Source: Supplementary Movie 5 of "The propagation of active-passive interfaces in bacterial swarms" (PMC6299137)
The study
The authors grow swarms of the rod-shaped bacterium Serratia marcescens (strain ATCC 274; cells about 1 µm wide, 5-7 µm long) on soft agar. They immobilise part of a swarm with intense, UV-containing light from an unfiltered mercury lamp (typically 60 s), then study the boundary between immobile (passive) and swarming (active) cells.

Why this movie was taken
It is the sample for the half-plane aperture, which gives a straight-edged exposed region rather than an octagon. Single panel, greyscale transmitted-light view of unlabelled cells in an approximately monolayer swarm, 63x objective (60x in the methods). Arrows are bacterial velocity vectors from particle image velocimetry; colour gives speed, blue 0 µm/s to red 50 µm/s. Arrows are drawn only in the lower part of the first frame; the upper part is presumably the exposed side, but this is not labelled. Scale bar 10 µm. No clock is printed; the stated playback is 6.5x, but the frame interval and time since exposure are not given.

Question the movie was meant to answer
How do the swarming bacteria move near a flat boundary with immobilised cells, and what, if anything, happens to that boundary over time?

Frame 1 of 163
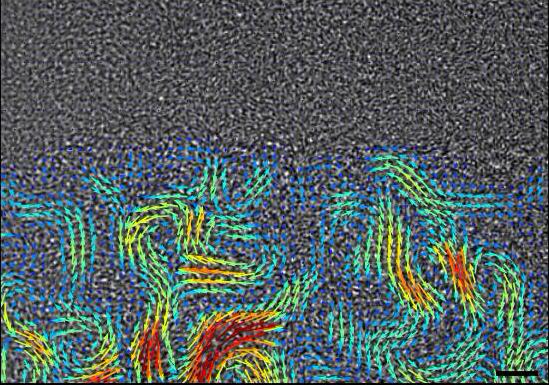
This is a swarm of Serratia marcescens, densely packed rods that share a thin liquid film on agar. In other work, swarm cells are driven by rotating bundles of flagella, and collisions and shared flow align neighbours into short-lived rafts, jets and vortices many cells across. Intense light containing UV stops cells swimming, probably by damaging the flagellar motors or their energy supply, although one frame cannot show the mechanism. The stopped cells remain in place as a crowded obstacle made of the same rods. The experiment asks how swimmers move against this obstacle and whether they can wear it away.

The active side is already in full collective motion. Cells stream in curving jets and swirls about 10-20 µm wide, several body lengths, with neighbouring streams running in different directions. The fastest streams, near 50 µm/s, lie some 40-50 µm from the edge of the presumed passive region. Closer in, most cells move slowly, and a few moderate streams bend to run along the edge. This suggests that the jammed cells resist flow and block movement across the border. The passive side is just as densely packed, but the absence of arrows there may reflect masking, so its stillness must be judged from later frames.

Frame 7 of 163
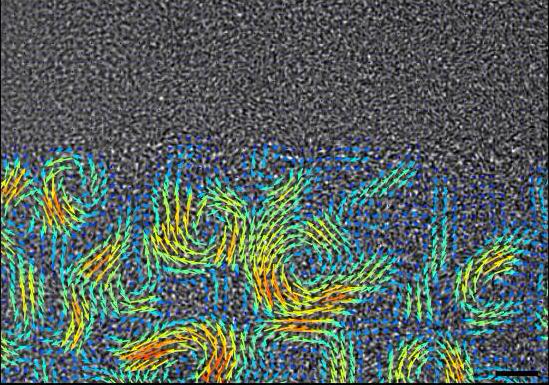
The swarming cells keep rebuilding their collective flow, while the passive side holds still: a bright speck and the surrounding cell texture there stay in place, so those cells really are immobile and the missing arrows are not just masking. A vortex on the active side tightens and then breaks up within a few frames. Beside it, opposing streams bend into a loop that closes into a swirl about 25 µm across. Such turnover is expected when self-propelled rods align with neighbours and stir their shared fluid, but the resulting bending and shear probably destabilise each stream.

A smaller vortex now turns within about 10 µm of the border, with fast cells about 15 µm away, so the earlier wide gap between the fastest streams and the edge was partly a momentary pattern. Flow still drops to slow or edge-parallel motion at the border itself, consistent with drag and blocking by jammed cells. The border shows no clear net shift yet, so these brief pushes have not visibly eroded it.

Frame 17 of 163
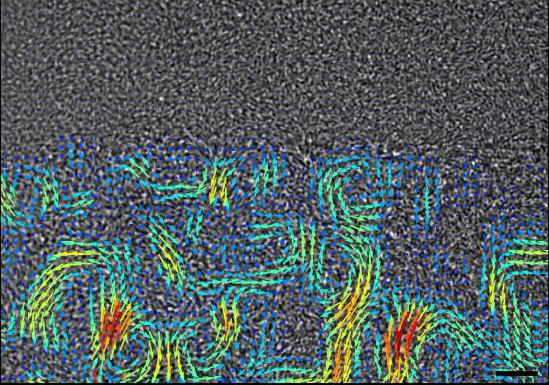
The swarm keeps trading one collective flow for another, and the immobilised cells still do not give way. The large vortex opens on one side, feeds a fast oblique jet, then fragments. Cells in the same area next form an S-shaped stream linking two swirls of opposite curvature, one of them almost touching the border. The stream's fastest part reaches about 50 µm/s further from the border, and it is already slowing and reshaping by the current frame. Reversing bends like these fit rods that align locally while the fluid they push returns around each jet.

Another jet near top speed briefly runs about 15 µm from the border, so passive cells probably slow swimmers only over a short range. The current lull near the edge, with the fastest streams deep again, may be chance. The immobile texture and its bright speck stay put, and the border only flickers locally, so repeated impacts have not yet visibly eroded it.

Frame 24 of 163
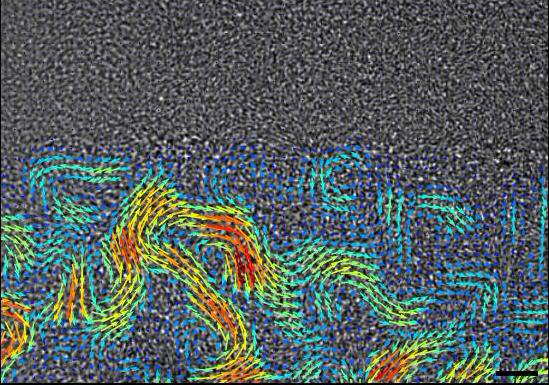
The swarm now joins its scattered jets into one long stream that heads toward the immobilised cells and bends back before it reaches them. Fast cells gather about 15-20 µm from the border, then organise into an arch: one limb runs toward the passive side, the crest bends roughly along it about 10 µm away, and the other limb turns back into the swarm. This arch holds its outline over several frames, while a second fast limb joins its underside. Jammed cells probably let little fluid or few rods through, so incoming flow must turn and return. Still, the crest stays clear of the passive cells and similar bends form deep in the swarm, so the border may not have caused this one.

The swirl that almost touched the border first closes into a vortex nearly 20 µm across, then opens, leaving a weak curl nearby. Its rise and decay, along with the arch, support reading the earlier lull near the edge as chance. The passive texture and its speck do not move, and the border shows no net shift that stands out from its flicker.

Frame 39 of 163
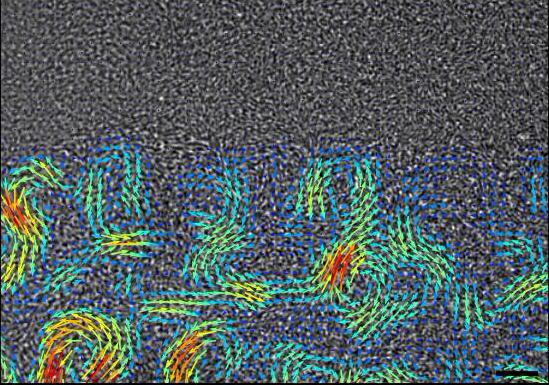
The swarm's arch has come apart, and its cells now drive flow close to the immobilised ones. The arch is replaced within a few frames by a long oblique jet that carries cells away from the border: it is slow beside the passive side, reaches nearly 50 µm/s some 15-20 µm out, and is fast again deep in the swarm before it dissolves. Meanwhile, streams of roughly 35-40 µm/s twice come within about 8-10 µm of the still cells. Drag and blocking by the passive cells therefore probably act over only one to two body lengths.

Flow arriving there does not cross. It now forms hairpin loops about 12 µm wide, with limbs roughly perpendicular to the border and slow crests along it, as expected if rods and fluid must turn back together. Deeper in, a faster swirl about 20 µm wide forms away from any wall, so bending itself is not unique to the border.

Beside one hairpin, measured motion reaches some 2-3 µm further into the passive side, about one step of the velocity grid. Averaged along the whole border, the limit of still cell texture has moved inward by only about 0.3 µm since the start. This may be the first loosening of edge cells, but it is still close to flicker. The passive interior and its speck remain fixed.

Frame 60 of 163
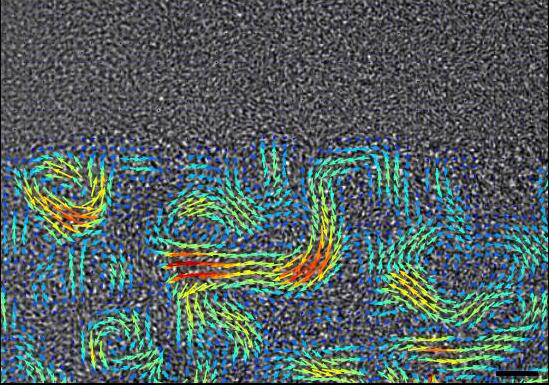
The swarm closes its border hairpin into a vortex nearly 20 µm across, within a few frames, then breaks it into fast jets, some near 50 µm/s only about 10 µm from the immobilised cells. After a brief lull, cells organise another vortex beside the border. It is fastest on its deep side and slower along the passive cells, as expected if they drag on the shared film. Beside it, cells drift slowly along the passive edge in a hairpin crest, then turn away from the border and speed up to nearly 50 µm/s as they bend into a deep stream. Flow is thus slow against the jammed cells and regains speed within one to two body lengths of leaving them. The repeated turning suggests that the jammed cells block through-flow without setting a fixed flow pattern.

Streams perpendicular to the border also form against it, and one small patch of moderate motion briefly extends 2-3 µm beyond it, then vanishes. Beneath that flicker, the still texture now ends about 0.4-0.5 µm further into the passive side than at the start, averaged along the whole border. This small retreat is the first to stand out from the noise, so edge rods are probably beginning to be shaken loose. Deeper passive texture and the speck stay fixed.

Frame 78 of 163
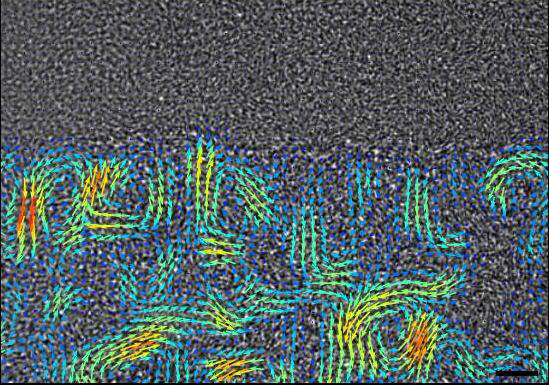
The swarm now brings its fastest flow close to the immobilised cells, whose edge is slowly giving ground. A jet near 50 µm/s bends sharply about 20 µm from the border. It becomes a tight loop whose fast limb runs to within about 8 µm of the still cells, then turns back, and which closes into a vortex. Next to it, cells roll into another vortex about 25 µm across with its rim moderately fast along the border. This weakens the idea that edge-side flow is always slow, so drag from the passive cells probably varies with the local film and cell packing.

Elsewhere, cells briefly join into a wavy edge-parallel stream more than 50 µm long. It breaks up quickly, so no single stream stays guided by the border.

By the current frame, a narrow jet aimed straight at the border carries measurable motion about 3 µm past the neighbouring edge. Such an excursion proves little by itself, but averaged along the border the still texture has now retreated by roughly 0.7 µm, and along one flank cells that earlier showed no measurable flow now move. Rods at the edge are therefore being dislodged or are regaining motion, most of a cell width deep. Deeper passive texture and the speck remain fixed.

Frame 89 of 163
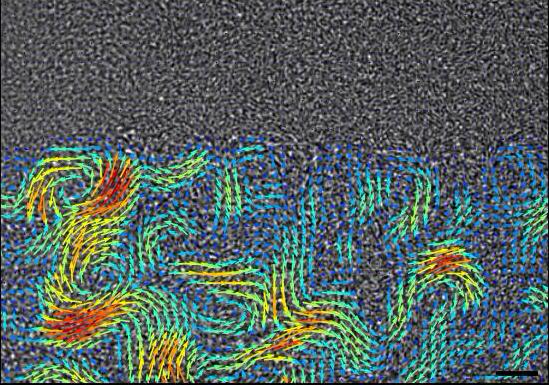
The swarm gathers its fastest flow against the immobilised cells and folds it into a linked pair of vortices. A loop beside the border first splits into smaller swirls. Then a narrow jet near 50 µm/s runs at the border almost head-on, and its speed falls away over the last 8 µm or so. Within a few frames the flow curls into a vortex about 20 µm across, slower along the passive cells. An S-shaped stream joins it to a second swirl deeper in the swarm with the opposite curvature, so the two counter-rotate. This link strengthens while neighbouring streams reorganise, probably because each swirl feeds aligned cells and fluid into the shared stream.

The narrow excursion beyond the edge seen earlier has shrunk, and another now reaches about 2-3 µm past neighbouring parts of the edge beside the new vortex. Single excursions come and go like this, but the limit of still texture keeps creeping inward, by about 0.9 µm since the start. Repeated shear and collisions are probably loosening rods at the rim a little at a time. The passive interior and speck remain fixed, so the bulk has not been mobilised.

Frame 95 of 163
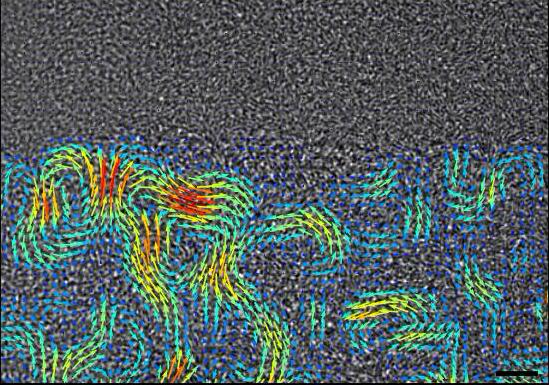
The swarm keeps its fast jet against the immobilised cells while rebuilding the flow around it. The S-shaped link to the deeper swirl breaks almost at once, yet the jet stays near 50 µm/s about 10 µm from the still cells, swinging from oblique to nearly perpendicular. The jet runs toward the passive side and splits there: its flow curves away to both sides, making two neighbouring loops of opposite sense. This is the pattern expected when rods and fluid meet an obstacle they cannot enter and must divide. Renewed connections to deeper streams probably help it outlast its neighbours.

One limb first runs along the border, then its fastest part shifts about 12 µm into the swarm, leaving slower cells along part of the edge. Even a persistent jet therefore does not hold flow against the passive cells.

Beside the jet, measured motion bulges 2-3 µm past the edge, then partly recedes. Averaged along the border, the still texture has retreated by about 1 µm, one cell width, since the start, so the passive side is wearing back at its rim while its interior and speck stay fixed.

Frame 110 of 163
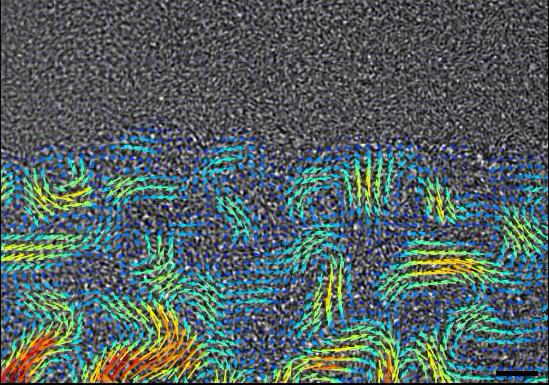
The swarm lets its long-lived border jet collapse and moves its fastest flow back into the bulk, so even that jet was a temporary alignment rather than one anchored by the immobilised cells. The jet stays fast only briefly. Beside it, cells close into a vortex about 20 µm across, which opens into an arch and then breaks into separate deep jets. Cells later rebuild an oblique jet near 50 µm/s about 15 µm from the border, with a smaller fast patch closer in, but both fade. The fastest streams are now some 45 µm or more away, while moderate streams still meet the edge nearly head-on or run along it.

Measured motion now reaches about 2 µm further into the passive side along a stretch some 25-30 µm long, broader than the earlier narrow excursions. Over the same frames the limit of still texture, averaged along the border, stays about 1 µm inside its starting position with little further change. Wear at the rim is therefore slow, and the wider stretch may be rods jostled in place rather than removed. The passive interior and speck remain fixed.

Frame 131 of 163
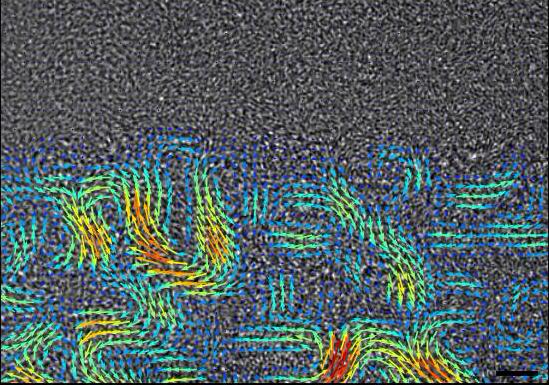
The swarm shifts its strongest flow sideways along the immobilised cells, and their rim keeps giving way slowly. A jet running parallel to the border first speeds up to about 50 µm/s, feeding a vortex nearly 20 µm across about 15 µm from the passive cells and bending into a hairpin at its far end. This S-shaped chain soon dissolves into slower oblique streams. Elsewhere, cells form an arch along the border, then a jet nearly perpendicular to it. These give way to an elongated loop, about 20-25 µm wide, whose fast limbs join deep in the swarm and close slowly along the passive cells. Drag at the border probably slows that end, while aligned rods deeper in keep driving the turn.

The 25-30 µm stretch of motion beyond the edge has not spread. It persists over about 12 µm beside the loop but has receded next to it, so measured motion there still comes and goes. The limit of still texture nevertheless retreats by a further 0.5 µm, to about 1.5 µm since the start. Rods at the edge are thus lost from the jammed layer even though no single push removes a visible patch. The passive speck and deeper texture remain fixed.

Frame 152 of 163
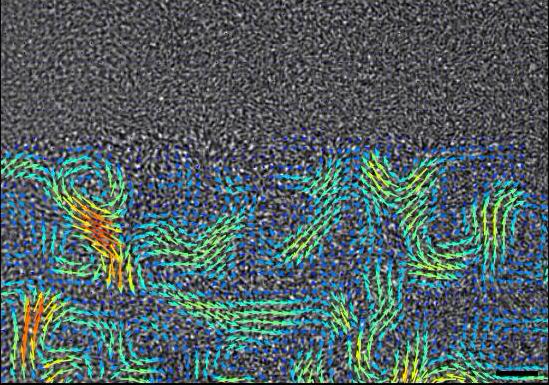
The swarm winds the elongated loop into its broadest vortex so far, then loses it within a few frames. The loop's limbs first bend into a fast S-shaped jet and an adjoining return limb. Cells then close these into a swirl about 30 µm across, with a long oblique stream joining it from deeper in the swarm. Aligned rods in that stream probably reinforce the turn. The rim stays fairly fast about 5-10 µm from the immobilised cells, so they confine the swirl without stalling it, and drag is again short-range. Its quick break-up into separate moderate streams suggests that bending and shear limit how large a vortex can last.

Cells next build a smaller vortex, about 20 µm across, beside the border, with a jet near 50 µm/s on its deep side that swings and slows by now.

Motion past the edge beside the old loop has receded, while another stretch reaches 2-3 µm further. These exchanges are mostly flicker or jostling laid over a slow, lasting retreat: still texture now ends about 1.6 µm further into the passive side than at the start. Deeper passive texture and the speck stay fixed.

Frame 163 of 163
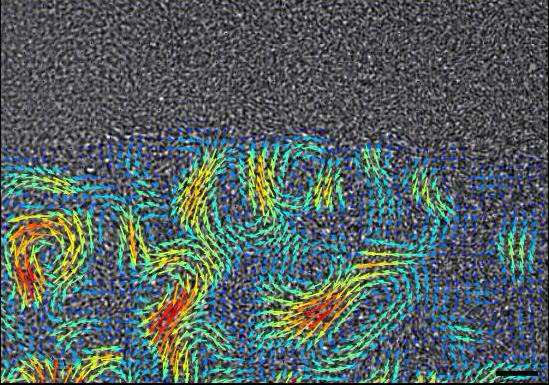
The swarm ends as it began, turning over its collective flow against jammed cells that it cannot enter, although the border has moved slightly into their side. The border vortex collapses into a fast arc, and cells there briefly send an oblique stream to the passive side that turns as a hairpin crest along it. Another loop, about 15-20 µm wide, opens into a perpendicular jet and breaks up. Cells then meet the border in several narrow streams and a hairpin about 10 µm wide, while a vortex nearly 20 µm across and jets near 50 µm/s form deeper.

Measured motion now reaches 2-4 µm further along a central stretch roughly 40-50 µm long, the broadest yet, but recedes beside the quieter flanks. Averaged along the border, still texture ends about 1.7 µm further into the passive side than at the start, close to two cell widths, and passive cells over about 4 µm have lost their original arrangement. Edge rods are therefore probably jostled first and then carried off or set free to move, although recovery of lightly exposed cells could also shift the border. The passive speck and deeper texture never moved, so this is slow wear at the rim rather than collapse of the jammed region.

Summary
Swarming *Serratia* rods pack into a thin film, where, in other work, flagellar propulsion, collisions and shared flow align neighbours into jets and vortices. Here active cells meet rods stopped by light. Near-UV light is known to slow this species [PMC7963483]; whether it acts on motors or on energy supply cannot be tested here. No clock or frame interval is given, so times are frame numbers.

At frame 1 the fastest streams, near 50 µm/s, ran 40-50 µm from the border. The swarm then kept rebuilding its flow: an arch at frame 24, border hairpins by frame 39, and near-maximal jets within about 8-12 µm of the still cells around frames 62-95. The longest-lived border jet ran at the passive cells and split to both sides (frame 95), then collapsed by frame 110. A vortex about 30 µm across formed and broke up between frames 131 and 152. The passive interior and its bright speck stayed fixed throughout, but the limit of still cell texture crept inward by about 1.7 µm.

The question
Swarming cells do not stream into the passive region. They turn along its edge and go back as hairpins and vortices, or divide when a jet meets it (frames 39, 60, 78, 95 and 163). Mean flow drops from about 18 µm/s in the swarm to about 10 µm/s at the still cells, over the last 10 µm or so, one to two body lengths. Within about 4 µm of the still cells the faster flow runs mostly along the border; at 6-12 µm it is slightly more perpendicular, as in hairpin limbs; beyond about 20 µm it has almost no preferred direction.

The boundary stays fairly flat but is not stationary. It shows no net shift over the first 20 frames or so, then moves into the passive side at about 0.01 µm per frame, reaching 1.6-1.8 µm by frame 163. The advance occurs along the whole border, though less in one quarter. The separate 2-4 µm excursions of measured motion, one or two steps of the velocity grid, come and go on top of this. Slow wear at the rim fits the study's dissolution movie, where a passive domain shrinks until it can no longer be detected. This recording is too short to show complete dissolution.

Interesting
First, vortices beside the border and deeper in the swarm have similar widths, mostly 15-25 µm. Cell alignment and shared flow, rather than the wall, may set this size. Confidence is moderate; velocity correlations measured against distance from the border, with cell length varied, would test it.

Second, the passive cells steer flow only within about two body lengths, and streams still meet them nearly head-on (frames 78 and 95). They may act as a rough or slightly leaky wall with no lasting hold on the flow. Confidence is moderate for the short range and low for leakiness; a smooth solid wall for comparison and tracer beads in the fluid would test it.

Third, the passive texture changes in a strip about 4 µm deep while the border moves less than 2 µm, so edge rods are probably jostled before they are released. The amount of local advance did not follow local mean swarm speed clearly. Confidence is moderate that the border moves and low on the cause: rods may be carried off, or cells at the rim that received less light may recover. Tracking sparsely labelled passive cells for longer would separate these.

